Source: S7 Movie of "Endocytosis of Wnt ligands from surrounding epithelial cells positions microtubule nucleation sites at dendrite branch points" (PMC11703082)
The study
The authors image ddaE sensory neurons (Class I dendritic arborization neurons) in living, immobilised 3-day-old Drosophila larvae, and use genetics to study Wnt signalling, endocytosis and microtubule nucleation in their dendrites.

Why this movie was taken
It is a photobleaching (FRAP) test of GFP-tagged clathrin light chain (GFP-Clc) at dendrite branch points. Left panel: control. Right panel: neuron expressing dominant-negative shibire/dynamin (shi-DN), used to block endocytosis constitutively at the scission step. The only marker shown is GFP-Clc, in inverted grey, so darker means more GFP-Clc. In each panel a GFP-Clc spot at a branch point was bleached, with its outline as the bleached region; labels read pre-bleach and post-bleach, and the caption says an arrow denotes the bleaching event. Confocal, 63x oil objective, room temperature. The printed clock runs 00:00 to 01:00 (apparently min:s; the caption says 90 s post-bleaching). The interval between frames is not stated. Scale bar 3 µm.

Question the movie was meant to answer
How does the GFP-Clc signal at the bleached spot behave over time after bleaching, and how do the control and shi-DN neurons compare?

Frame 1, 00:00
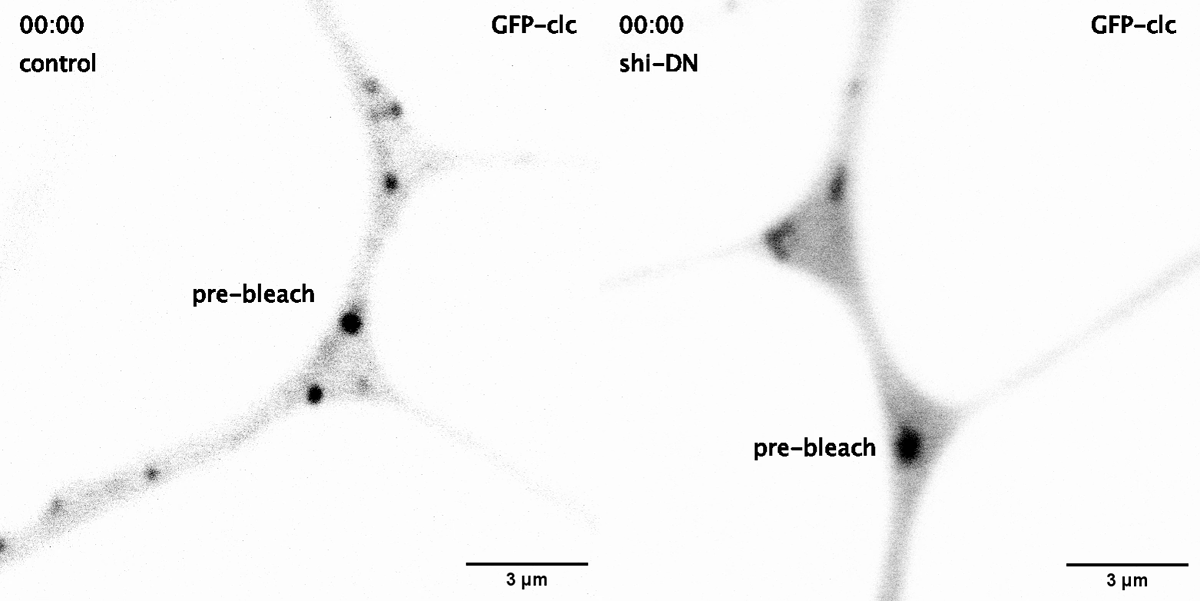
The dendrites of these ddaE sensory neurons fork at triangular branch points, and GFP-Clc reports where clathrin light chain gathers there. Clathrin triskelia normally move from the cytosol onto membrane, assemble a coat around a budding pit, and leave again when dynamin cuts the vesicle free and Hsc70 with auxilin strips the coat. In a companion two-colour movie of ddaE, stationary clathrin puncta coincide with the plasma-membrane adaptor AP2, so the compact spots at branch points are probably endocytic sites. Endosomes also sit at most ddaE branch points, whereas Golgi is seen only occasionally (PMC7067398), so some spots could instead be endosomal; this marker alone cannot decide for a given one.

Before bleaching, the control neuron holds its clathrin in compact, round puncta, two strong ones at the lower branch point and others at the upper branch point and along the dendrite, over a faint cytosolic pool. The shi-DN neuron instead has one large spot at its lower branch point and broader, irregular patches tucked into the corners of the upper one. That would fit coated membrane accumulating when scission fails, though one neuron per genotype cannot establish it. Its branch points also carry more diffuse GFP-Clc, which may mean a larger free pool or just different expression or display scaling.

Bleaching will test whether the clathrin in these spots is locked in place or keeps exchanging with unbleached clathrin, and whether that exchange needs dynamin.

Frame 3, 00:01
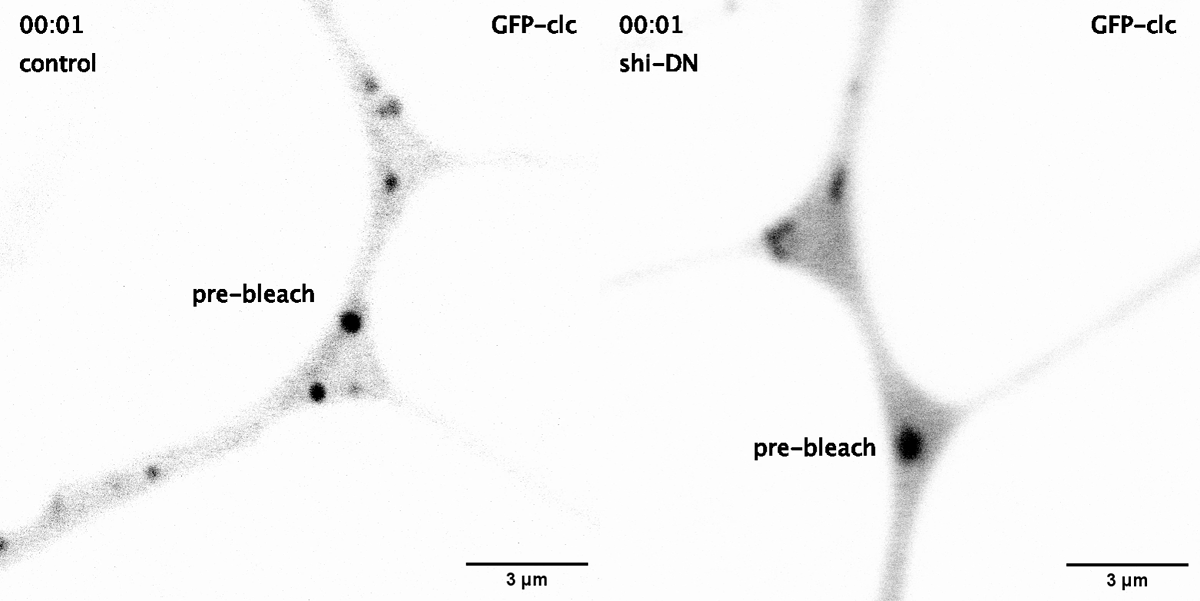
Neither bleached site has been hit yet, and both neurons hold their main clathrin accumulations steady for this second. The large control punctum and the large shi-DN spot keep their place and strength, so any later loss at those sites can be judged against a stable starting point. Steady brightness does not mean static molecules, because balanced arrival and departure of triskelia would look the same.

The dimmer control puncta are less settled. The faint one in the lower branch point shifts about 0.2 µm toward its strong neighbour, while the bright spot above it stays fixed, and the close pair at the upper branch point draws into one blurred cluster. Such movement is probably small clathrin-bearing vesicles or endosomes jostling in the cytoplasm, though movement in depth could contribute. In the shi-DN neuron the corner patches stay essentially put, consistent with clathrin held on anchored membrane, but one second is too short to show that.

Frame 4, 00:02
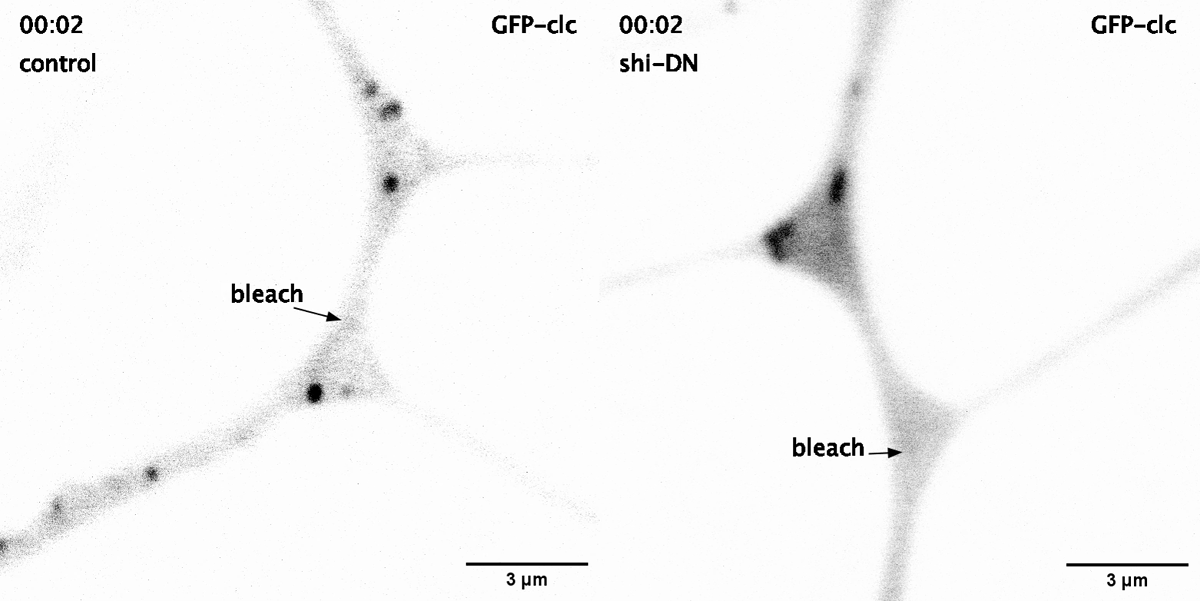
The bleach has destroyed the GFP fluorescence on the clathrin in both target spots. The coats themselves are presumably still there but dark, so any signal that returns must come from unbleached GFP-Clc arriving. In each neuron the target falls to about the level of the surrounding cytoplasm with no spot yet visible, so both start their recovery from near zero. The control's neighbouring punctum, less than 2 µm away, keeps its signal, so the coats hit were confined to the target.

The soluble pool is hit more widely. Diffuse GFP-Clc across the lower branch point drops by about two-fifths in the shi-DN neuron and by about a quarter in the control. Soluble clathrin probably diffused through the beam during the pulse, or the bleached area was wider than the spot; either leaves less fluorescent clathrin nearby to refill the coat, for a short time in both neurons.

Unbleached puncta darken in both neurons, as does the diffuse pool at the shi-DN upper branch point. A display or focus change is likelier than sudden clathrin recruitment, so recovery should be judged against these unbleached puncta.

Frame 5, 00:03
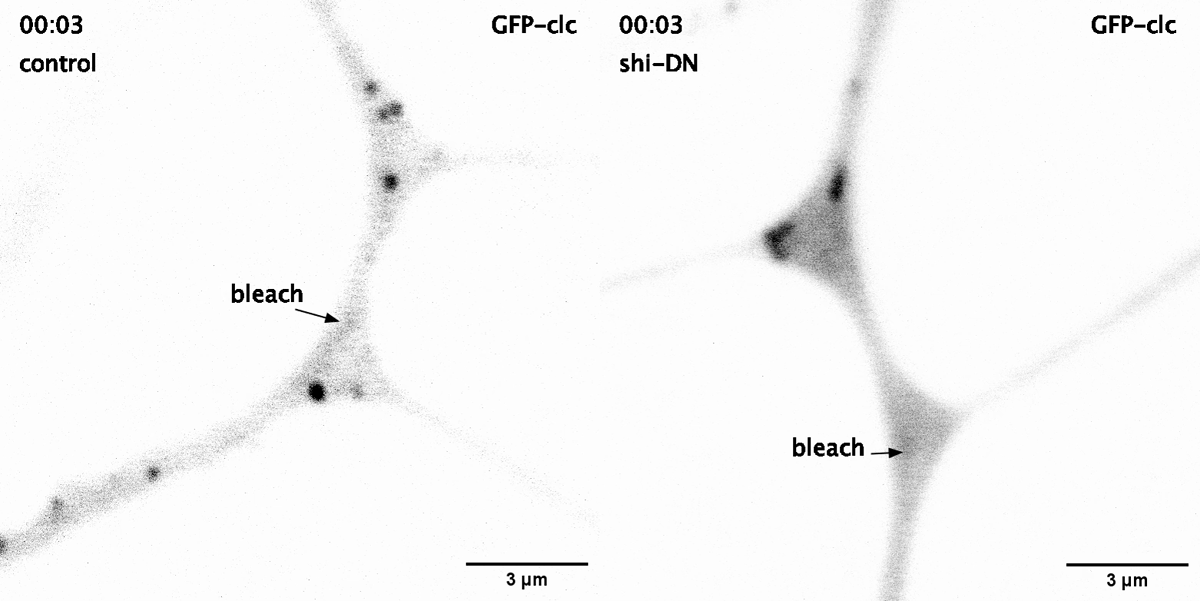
Soluble clathrin is already flowing back into the bleached branch point of the shi-DN neuron, ahead of any clear coat recovery. Its diffuse GFP-Clc deepens across the whole triangle, as expected if unbleached triskelia diffuse in along the dendrite, a trip of a few micrometres that a cytosolic protein can make in seconds. The unbleached corner patches at the upper branch point fade slightly meanwhile, so general brightening of the image does not explain the gain. At the bleached spot there is at most a faint hint of extra signal, too weak to call coat exchange.

The control's target also shows no clear punctum yet, so the genotypes cannot be separated. Its small clathrin carriers keep jostling: the faint punctum in the lower branch point moves about 0.2 µm away from its strong neighbour, and the upper cluster resolves into two again. The earlier blurring was therefore probably close approach, not fusion.

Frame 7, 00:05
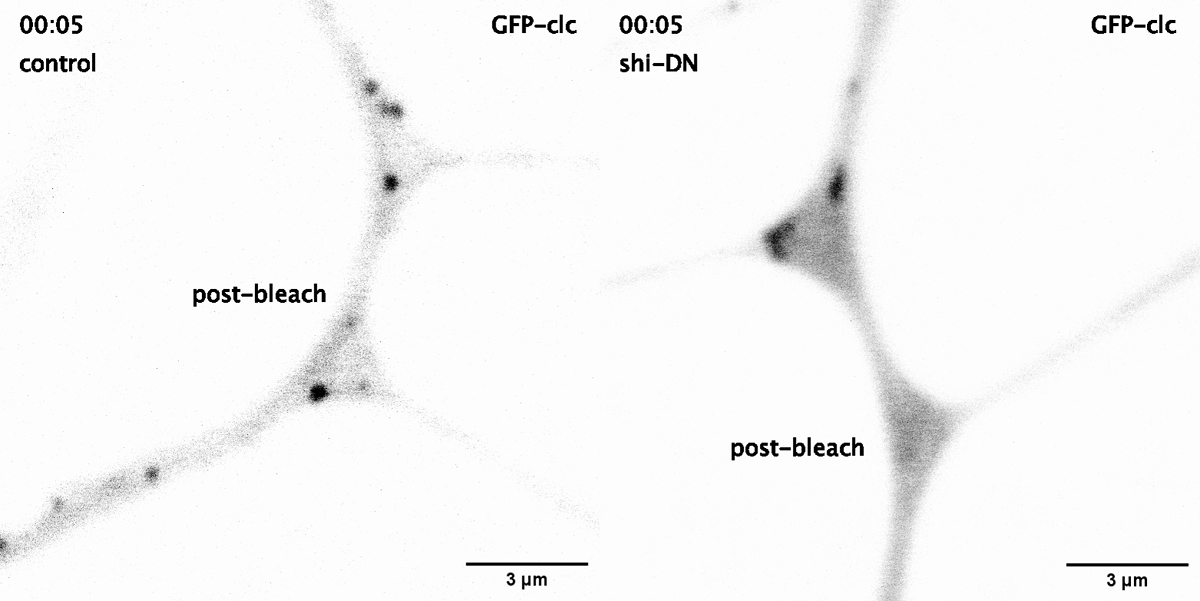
The control's bleached site is starting to regain clathrin: a small, faint GFP-Clc punctum now sits at the target position, about 2-3 s after the bleach, still far weaker than its unbleached neighbour. Unbleached triskelia are probably swapping into a coat that stayed in place. A carrier moving in or a new coat assembling there could look the same, though no punctum is seen travelling to the site.

In the shi-DN neuron, diffuse GFP-Clc in the bleached branch point stays up, and a slight, blurry concentration appears near the target. It barely exceeds the surrounding cytosol, so exchange there is possible but not established. In mammalian cells, clathrin in pits keeps exchanging over tens of seconds even when budding is blocked, so some return without scission would be plausible. The unbleached corner patches hold their shape.

The control's faint lower punctum shifts again toward the thin side branch and its upper pair blurs together, continuing the earlier jostling.

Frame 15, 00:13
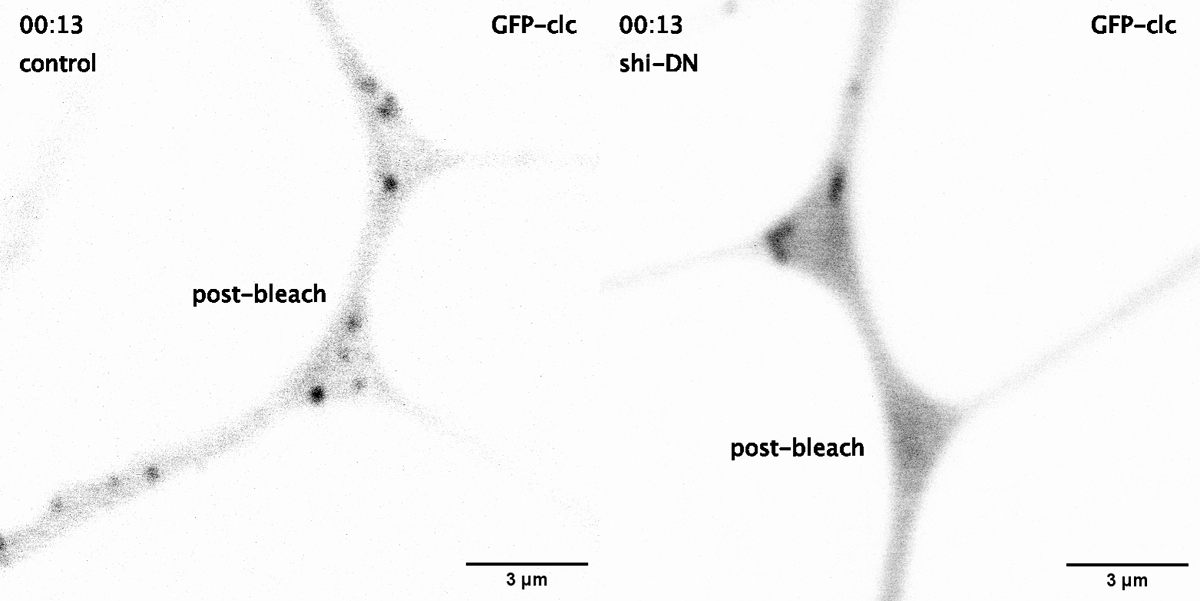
The control neuron keeps loading fresh clathrin onto its bleached site. The faint punctum there strengthens until about 00:09, then changes little, though it is still weaker than its strong neighbour. It stays in place, with no carrier seen arriving, which favours unbleached triskelia exchanging into a retained coat, although a new coat assembling there remains possible. The unbleached control puncta dim slightly, probably from imaging, so the gain is not general brightening.

The shi-DN neuron shows no matching recovery. Its branch point stays filled with diffuse GFP-Clc, but the slight concentration near the target has not grown into a distinct spot. Supply of soluble clathrin is therefore probably not the limit; the coat may exchange slowly when dynamin is blocked, or weak recovery may be hidden by the higher cytosolic signal.

A faint punctum also appears inside the control branch point from about 00:08 and another along its dendrite. These could be new coats or carriers entering focus.

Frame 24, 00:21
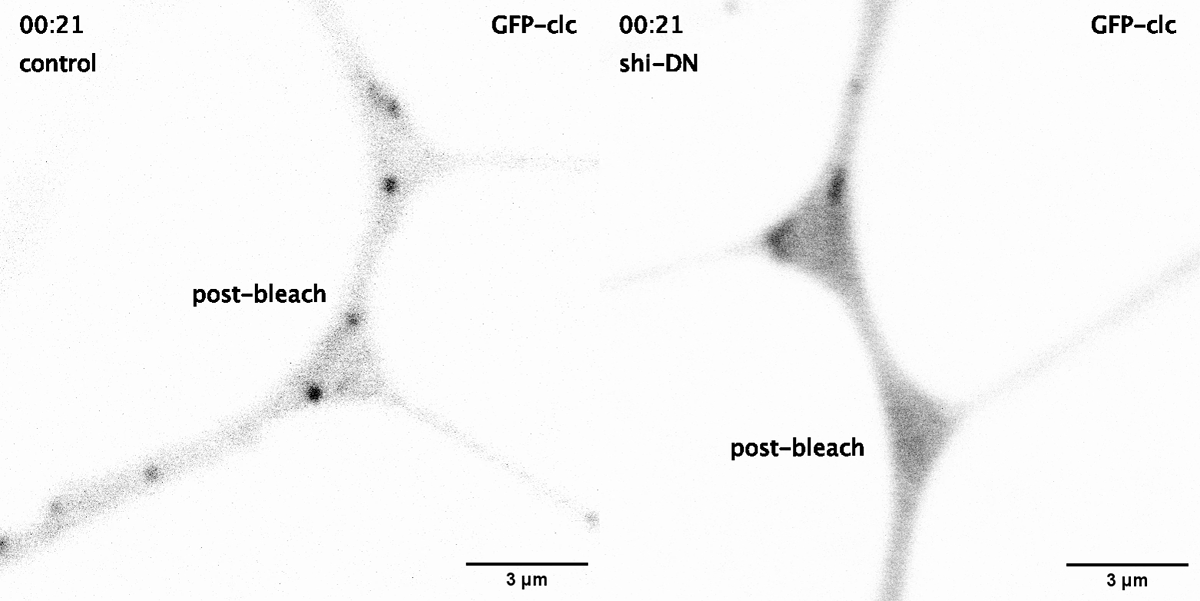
The control neuron's bleached site gains clathrin only slowly now: its punctum stays in place and strengthens a little to about 00:20, then slips back by 00:21, still at roughly half its strong neighbour's contrast. The neighbour strengthens over the same seconds, so part of the gain is not recovery. Diffuse GFP-Clc in this branch point refilled within a few seconds of the bleach, so a dark local pool is not what limits the return; more likely some clathrin in the coat exchanges quickly and the rest slowly. Partial recovery is also the usual result when clathrin structures are bleached in other cells, and it can reflect added clathrin as well as exchange (PMC6781453).

The shi-DN neuron has plenty of diffuse GFP-Clc around its target, yet still forms no distinct spot there about 18 s after the bleach. This strengthens the case for slow coat exchange, although the bleached structure could have left the focal plane. The unbleached upper patches keep to their corners but fade and lose contrast, probably from imaging or focus drift.

The control's dim puncta are short-lived: those inside the branch point flicker and are nearly lost by 00:21, as is one along the dendrite, while another appears far out on the thin side branch at 00:20. Uncoating or carrier movement could explain this, but that branch also sharpens, so a focus shift probably contributes.

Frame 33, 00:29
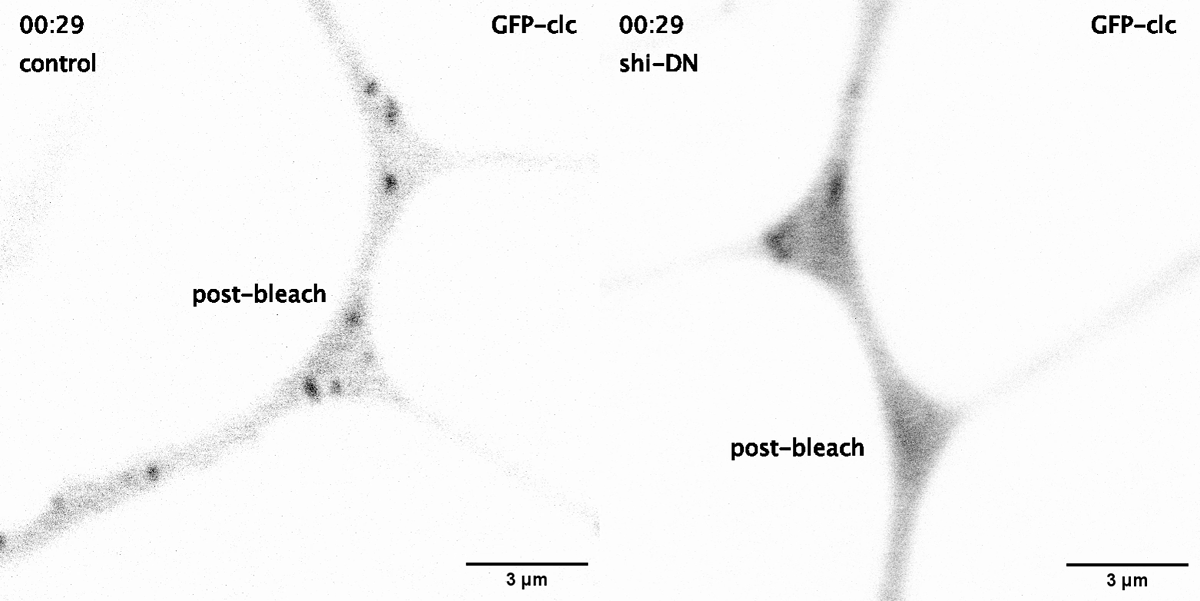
The control neuron's strong reference punctum stops looking like a single coat: around 00:26-00:27 it dims and stretches into closely spaced parts, and by 00:29 an elongated spot sits beside a weaker one about 0.6 µm away. Several clathrin structures probably cluster there and are moving relative to one another, although a faint neighbour was already emerging before the stretch, so budding from the main spot is not shown. The whole control dendrite blurs at 00:24 and then resharpens while the thin side branch fades, so a focus shift contributes.

The bleached site keeps its clathrin punctum in place. It looks strongest around 00:26 and weaker again by 00:29, so no net gain is established. Its narrower gap from the neighbour partly reflects the neighbour's dimming.

The shi-DN neuron still forms no distinct spot about 26 s after the bleach, despite abundant diffuse GFP-Clc. Its unbleached patches remain in their corners, with only small internal changes, consistent with clathrin held on anchored membrane.

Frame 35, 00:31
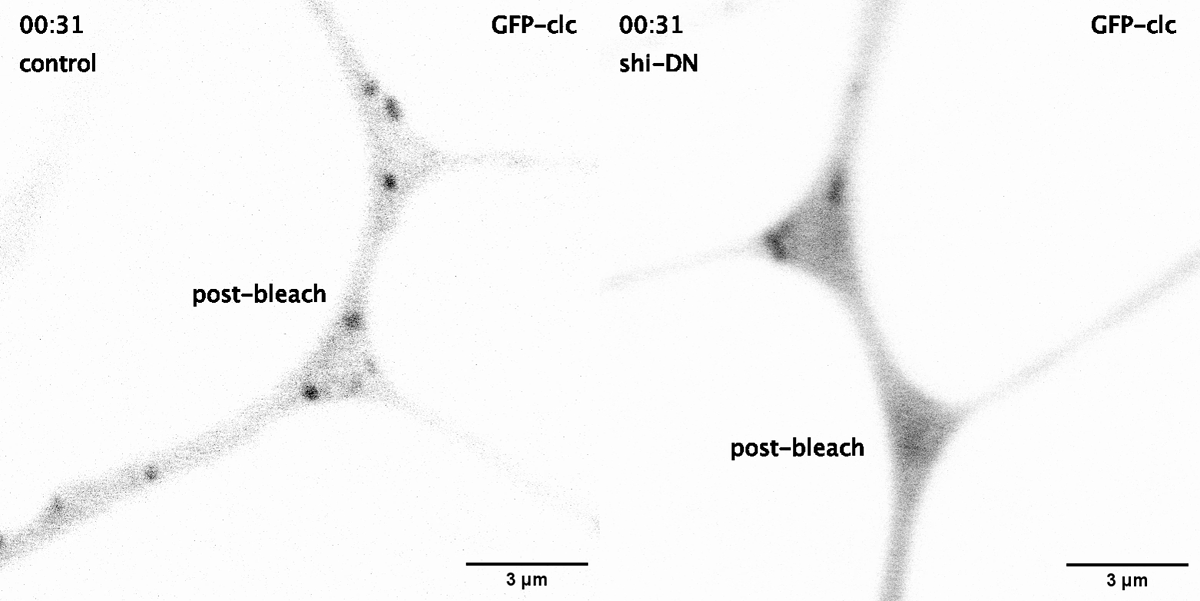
The control neuron's strong reference punctum becomes compact and round again while its weaker companion disappears from beside it. The companion brightens and sits about 0.75 µm away at 00:30; by 00:31 only a punctum about half as strong remains, roughly 0.4 µm farther toward the thin side branch. A small clathrin carrier probably moved off, although it could equally have partly uncoated or left focus while another dim structure appeared. The main coat persists, so its earlier stretching fits neighbouring structures overlapping better than a single coat breaking apart.

The bleached control site still holds its punctum in place. It dips at 00:30 and looks stronger at 00:31, but this is within its recent flicker, so the slow phase continues.

The shi-DN neuron still gathers no distinct clathrin spot at its target about 28 s after the bleach. Its lower branch point darkens as a whole over these seconds and its thin side branches become clearer, so a small focus change explains the gain better than clathrin loading onto a coat. Its unbleached patches stay in their corners.

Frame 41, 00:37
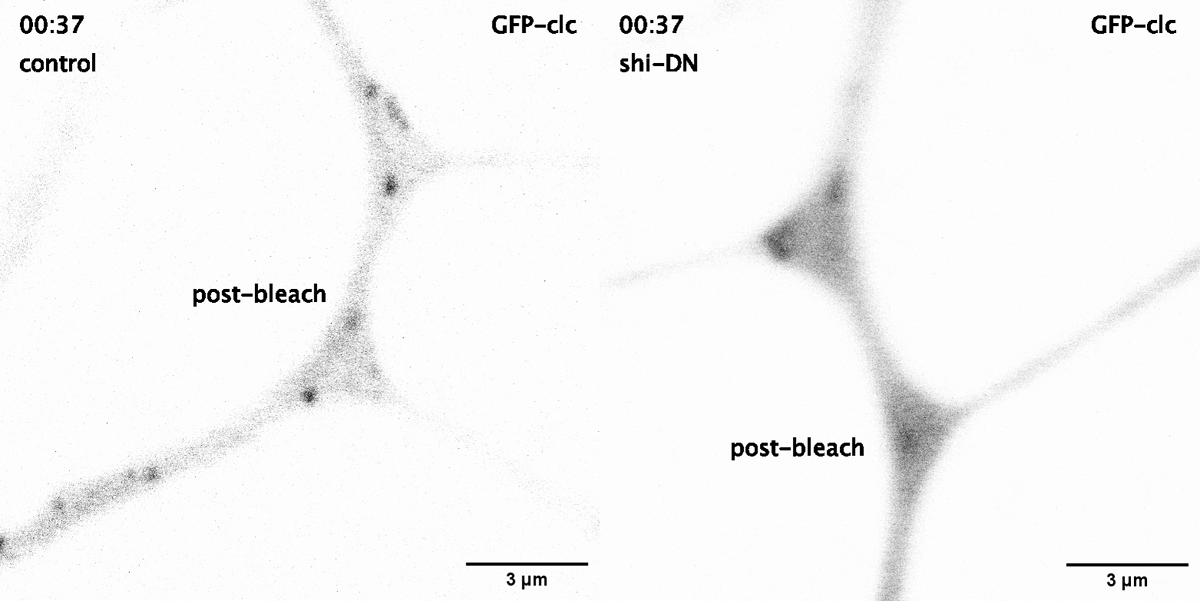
The control neuron's bleached site stops gaining signal and dims, but it does so together with the clathrin spots that were never bleached. Its punctum stays in place, fades after about 00:34 and is still clearly above the cytosol at 00:37. Its neighbour is strongest at 00:33-00:34 and then dims too, and the punctum at the base of the upper branch point also weakens. A shared decline points to focus or imaging loss; clathrin leaving this one coat need not be invoked. The recovery so far is partial, about a third of the target's starting contrast at best.

Elsewhere in the control, one member of the upper pair repeatedly lengthens and compacts, then ends as a faint chain nearly 1 µm long along the dendrite edge. Several small clathrin-bearing structures, or one tubular endosome, would fit. A second punctum also appears beside the one in the lower dendrite at 00:36-00:37.

The shi-DN neuron now carries a small, blurred concentration of GFP-Clc centred within about 0.2 µm of its target. It stands only a little above what the branch point already showed soon after refilling, and it deepens while an unbleached upper patch blurs and the thin side branch sharpens. Slow exchange without scission and a focus change are both possible.

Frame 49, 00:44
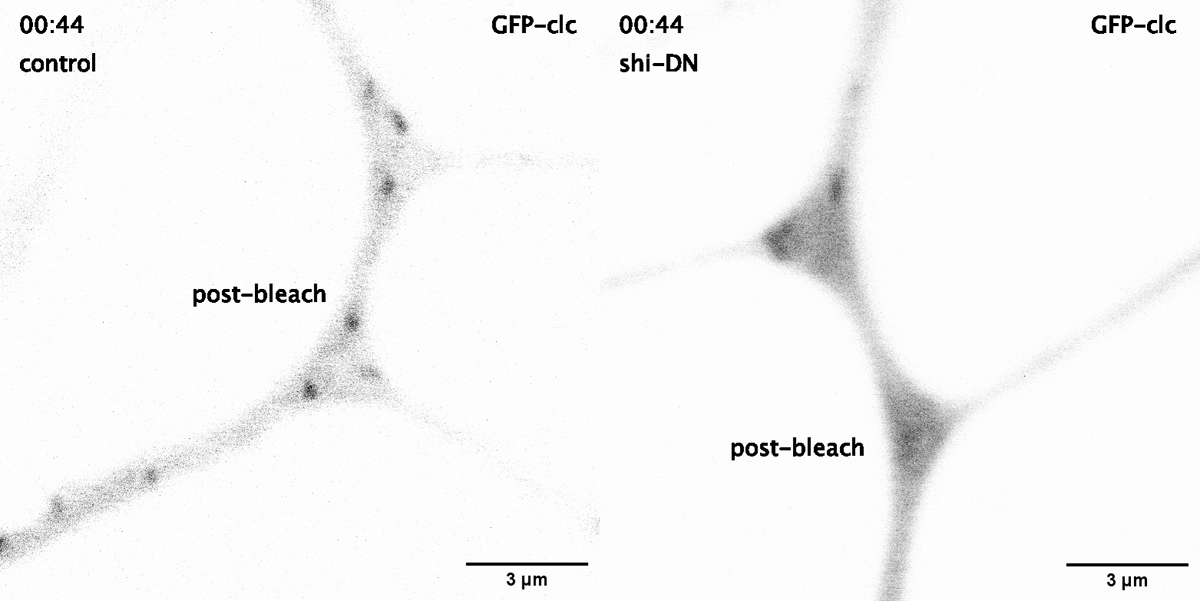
The control neuron's bleached site regains clathrin signal: from about 00:39 its punctum sharpens in place, and by 00:44 it nearly matches its strong neighbour. That neighbour and the unbleached punctum at the base of the upper branch point are no stronger than at 00:37, so general brightening does not explain the gain. The parity owes as much to the neighbour, which has lost more than half its starting contrast, as to the target, which has regained about a third of its own. With no carrier seen arriving, continued exchange into a retained coat fits best, though renewed assembly at the same spot is possible.

The control's faint upper chain gathers into one compact, strong punctum by 00:39-00:41, then weakens and lengthens again. Clustered carriers or a tubular endosome turning in the focal plane could do this.

The shi-DN neuron keeps the broad, low concentration of GFP-Clc at its target through this interval; single frames look patchy, but over several seconds it neither disperses nor condenses into a compact coat. It lies where the bleached spot was and is slightly stronger than ten seconds earlier, so a little clathrin may be exchanging there. The thickest part of the branch point could give a similar peak, and the focus has shifted slightly.

